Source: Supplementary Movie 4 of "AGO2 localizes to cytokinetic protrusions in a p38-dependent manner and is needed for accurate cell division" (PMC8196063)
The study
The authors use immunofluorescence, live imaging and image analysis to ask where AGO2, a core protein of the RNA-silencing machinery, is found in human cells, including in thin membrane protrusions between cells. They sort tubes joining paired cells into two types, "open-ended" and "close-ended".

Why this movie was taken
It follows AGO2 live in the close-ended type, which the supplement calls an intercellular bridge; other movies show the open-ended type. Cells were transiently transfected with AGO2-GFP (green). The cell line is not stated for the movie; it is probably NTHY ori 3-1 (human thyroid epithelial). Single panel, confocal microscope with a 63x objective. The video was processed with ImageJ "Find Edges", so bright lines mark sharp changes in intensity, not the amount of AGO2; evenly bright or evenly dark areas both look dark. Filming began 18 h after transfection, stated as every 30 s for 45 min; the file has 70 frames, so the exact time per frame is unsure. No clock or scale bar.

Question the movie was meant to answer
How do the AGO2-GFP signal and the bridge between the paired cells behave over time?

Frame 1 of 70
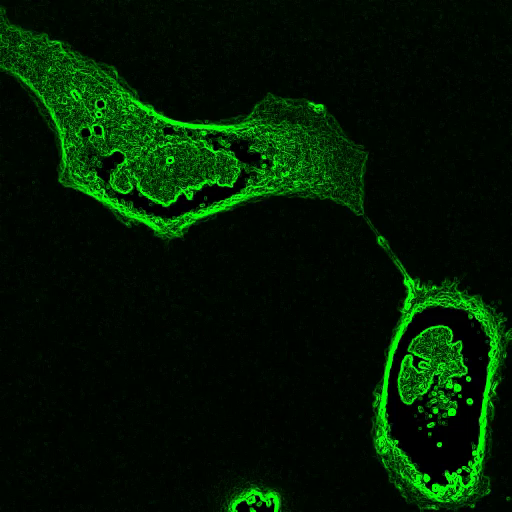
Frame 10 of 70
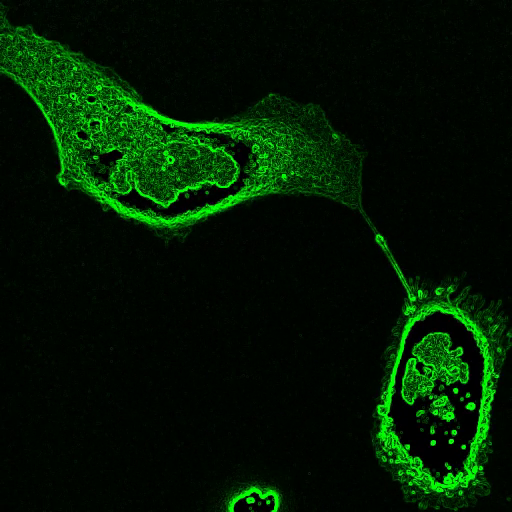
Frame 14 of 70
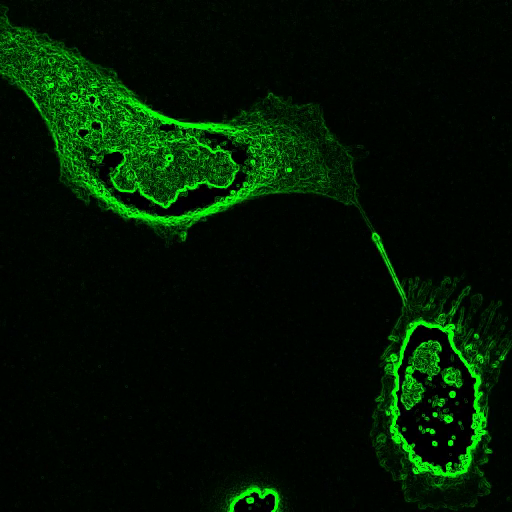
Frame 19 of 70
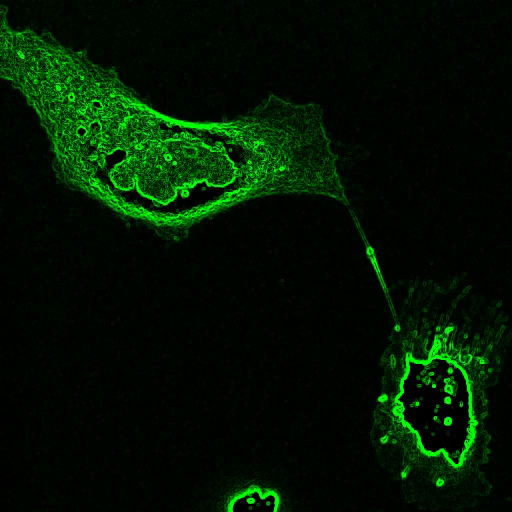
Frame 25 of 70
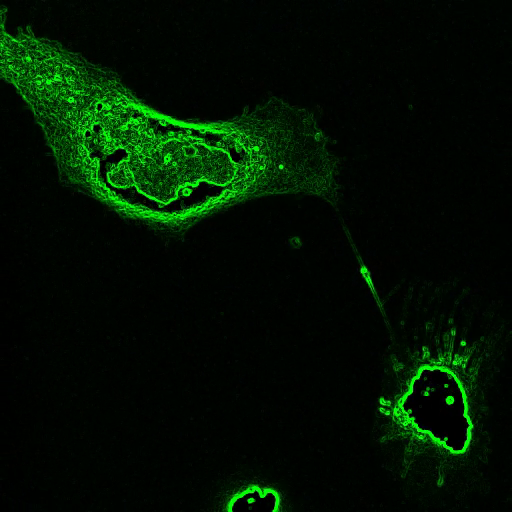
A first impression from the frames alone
AGO2-GFP edge signal steps at the swelling, with the stronger stretch nearly always on the compact-cell side. Frames: from about frame 6 to 34 the tube beside the swelling is brighter toward the compact cell and faint toward the spread cell. The bright stretch becomes short near frames 40-52, then shows again on the same side around frames 58-66, travelling with the swelling. Knowledge: a midbody plug can limit cytoplasmic mixing. Inference: the swelling could be a diffusion barrier, with each arm keeping the AGO2-GFP level of its own cell (the compact cell is the more saturated). This would be the movie's best indirect hint that the bridge is closed. Edge filtering also responds to tube diameter and focus, so a thicker arm could give the same look.

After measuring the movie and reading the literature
One bridge arm stays brighter, then evens out
In one filmed pair of human cells joined by a thin bridge, the arm on one side of the bridge's central swelling was brighter in all of the first 40 of 66 measured frames and then evened out. A temporary, thicker, tapering arm left by the retracting cell is the likeliest cause, but neither thickness nor blocked mixing could be tested in this filtered movie.

The tests that the barrier claim needs (raw signal over a volume dye, bleaching of one arm) cannot be run on this filtered movie. What follows concerns one bridge.

Two cells, probably sisters at the end of division, are joined by a thin bridge with one swelling, most likely the midbody region (inference: the paper identifies close-ended tubes as cytokinetic; no marker is shown here). The first reader saw a brightness step at the swelling and proposed that it separates the arms.

The early step is seen. The compact-cell arm was brighter in 40 of 40 frames up to frame 40; the ratio rose from 1.5 (frames 1-6) to 5.7 (15-17) and was 2.4 at 35-40. Edge filtering does not ruin this comparison: in raw Movie 3, edge and raw signals agree (r = 0.95). The late part fails. In frames 47-66 the compact arm was brighter in only 7 of 20, and in the claimed return, frames 58-66, in 3 of 9.

Why one arm is bright is inferred. As the compact cell retracts, its arm looks like a wedge narrowing away from the swelling (by eye). Signal is strongest beside the swelling and faintest near the compact cell (531, 163, 80; frames 25-29); an arm holding its own cell's level should not be dimmest there. A simulated arm 2.2 times thicker at equal concentration gives a 3.9-4.4-fold step. But the same simulation predicts a width gain of 0.13-0.67 px, and the measured gain at peak contrast was 0.05 px, so thickness is not established and I lowered it to about 50%.

Some facts favour a barrier: the spread arm ranged 132-306 while its neighbour ranged 195-895, uncorrelated (-0.15). Others do not: both arms rose together near frame 30, and the contrast vanished with the swelling intact. Unequal shapes alone could look uncoupled.

Controls do not settle it. The other close-ended bridge (1 of 1) has a weaker, noisy asymmetry. An even open-ended tube has none, but a beaded open-ended one varies from 0.31 to 13, so inequality is not specific to closure.

The paper describes these structures as non-homogeneous with a larger AGO2 object, and shows AGO2 on both arms with a gap; I found no report of this step there. Remodelling with one-sided cleavage is known, and exchange has been tested by photoactivation elsewhere. What is left as new is a time course of arm contrast in one bridge, cause untested.

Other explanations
Shares overlap and need not sum to 100%.
1. Swelling as a barrier, holding an AGO2-GFP pool on one side (about 35% as a real contributor). For: abrupt edge at the swelling; no correlation between arms (-0.15); small width gain at peak contrast. Against: unequal static shapes give the same picture; both arms rise together near frame 30; contrast is lost with the swelling intact; a beaded open-ended tube also has unequal halves. Passage across the swelling: untested.
2. Strict version, each arm keeping its own cell's level (under 10%). Against: the compact arm is dimmest nearest the compact cell, and the arms are equal in frames 47-66. Cell levels cannot be compared: both bodies contain evenly bright areas that look dark after filtering.
3. AGO2-GFP bound to bridge microtubules, more on one arm (about 20%). The paper shows AGO2 with alpha-tubulin and Aurora B on midbody arms. Against: its fixed examples have two broadly similar arms. Untested here: no tubulin channel.
4. Focus or tilt (about 15%). For: gradual fade, and the shared rise near frame 30. Against: the step sits beside the swelling, whose edges stay sharp.
5. Clipping, drift or noise as the whole cause (under 5%). Against: 40 of 40 early frames, two arms compared within each frame.

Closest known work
Nearest: PMC8196063 (source, opened in passages): same movie; reports a non-uniform AGO2 bridge with arms, gap and larger object. Left as new: only the arm-to-arm contrast and its time course in one bridge (40 of 40 early frames, lost by frame 47).
PMC3909275 (opened, passages): bridge with a central stem-body bulge and narrower sites, a microtubule bundle that narrows, cleavage on one side; HeLa anillin/septin/tubulin, not AGO2. Nearest for bridge remodelling.
PMC4372032 (opened, passages): photoactivated tubulin-GFP passes between fly germline stem cell and daughter until abscission; the kind of exchange test missing here.
PMC9730121 (opened, passages): review of bridge tension; a caveolae pool higher in one daughter correlates with the side of first abscission; not cytosolic protein.
PMC6642579 (opened, passages): Ago2 at the midbody in fixed breast cells; no live arm asymmetry.
PMC9669650 (opened, passages): review; restricted diffusion in germline bridges.
PMC5823655 (keyword search returned no match; abstract only): fibroblast abscission by tension.

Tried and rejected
First trace locked on the swelling's far lobe (frames 15-17, 57-62) and gave false ratios of 0.6 and 0.4; re-centred in a check. Branch point as the limit of the bright stretch: near half-fall in frames 21-33, but in 41-49 the branch is at 3-5 px while half-fall stays at 12-15, and after frame 55 it is far beyond half-fall, so it is not the sole cause. Edge width to separate thickness from concentration: inconclusive, and at peak contrast smaller than simulated. Width along the wedge, frame by frame, was not measured; the wedge rests on a check by eye. Eight searches on bridge diffusion, tension, ripples or septin barriers and one on AGO2 at the midbody found no report of this asymmetry; the index covers only openly licensed papers.

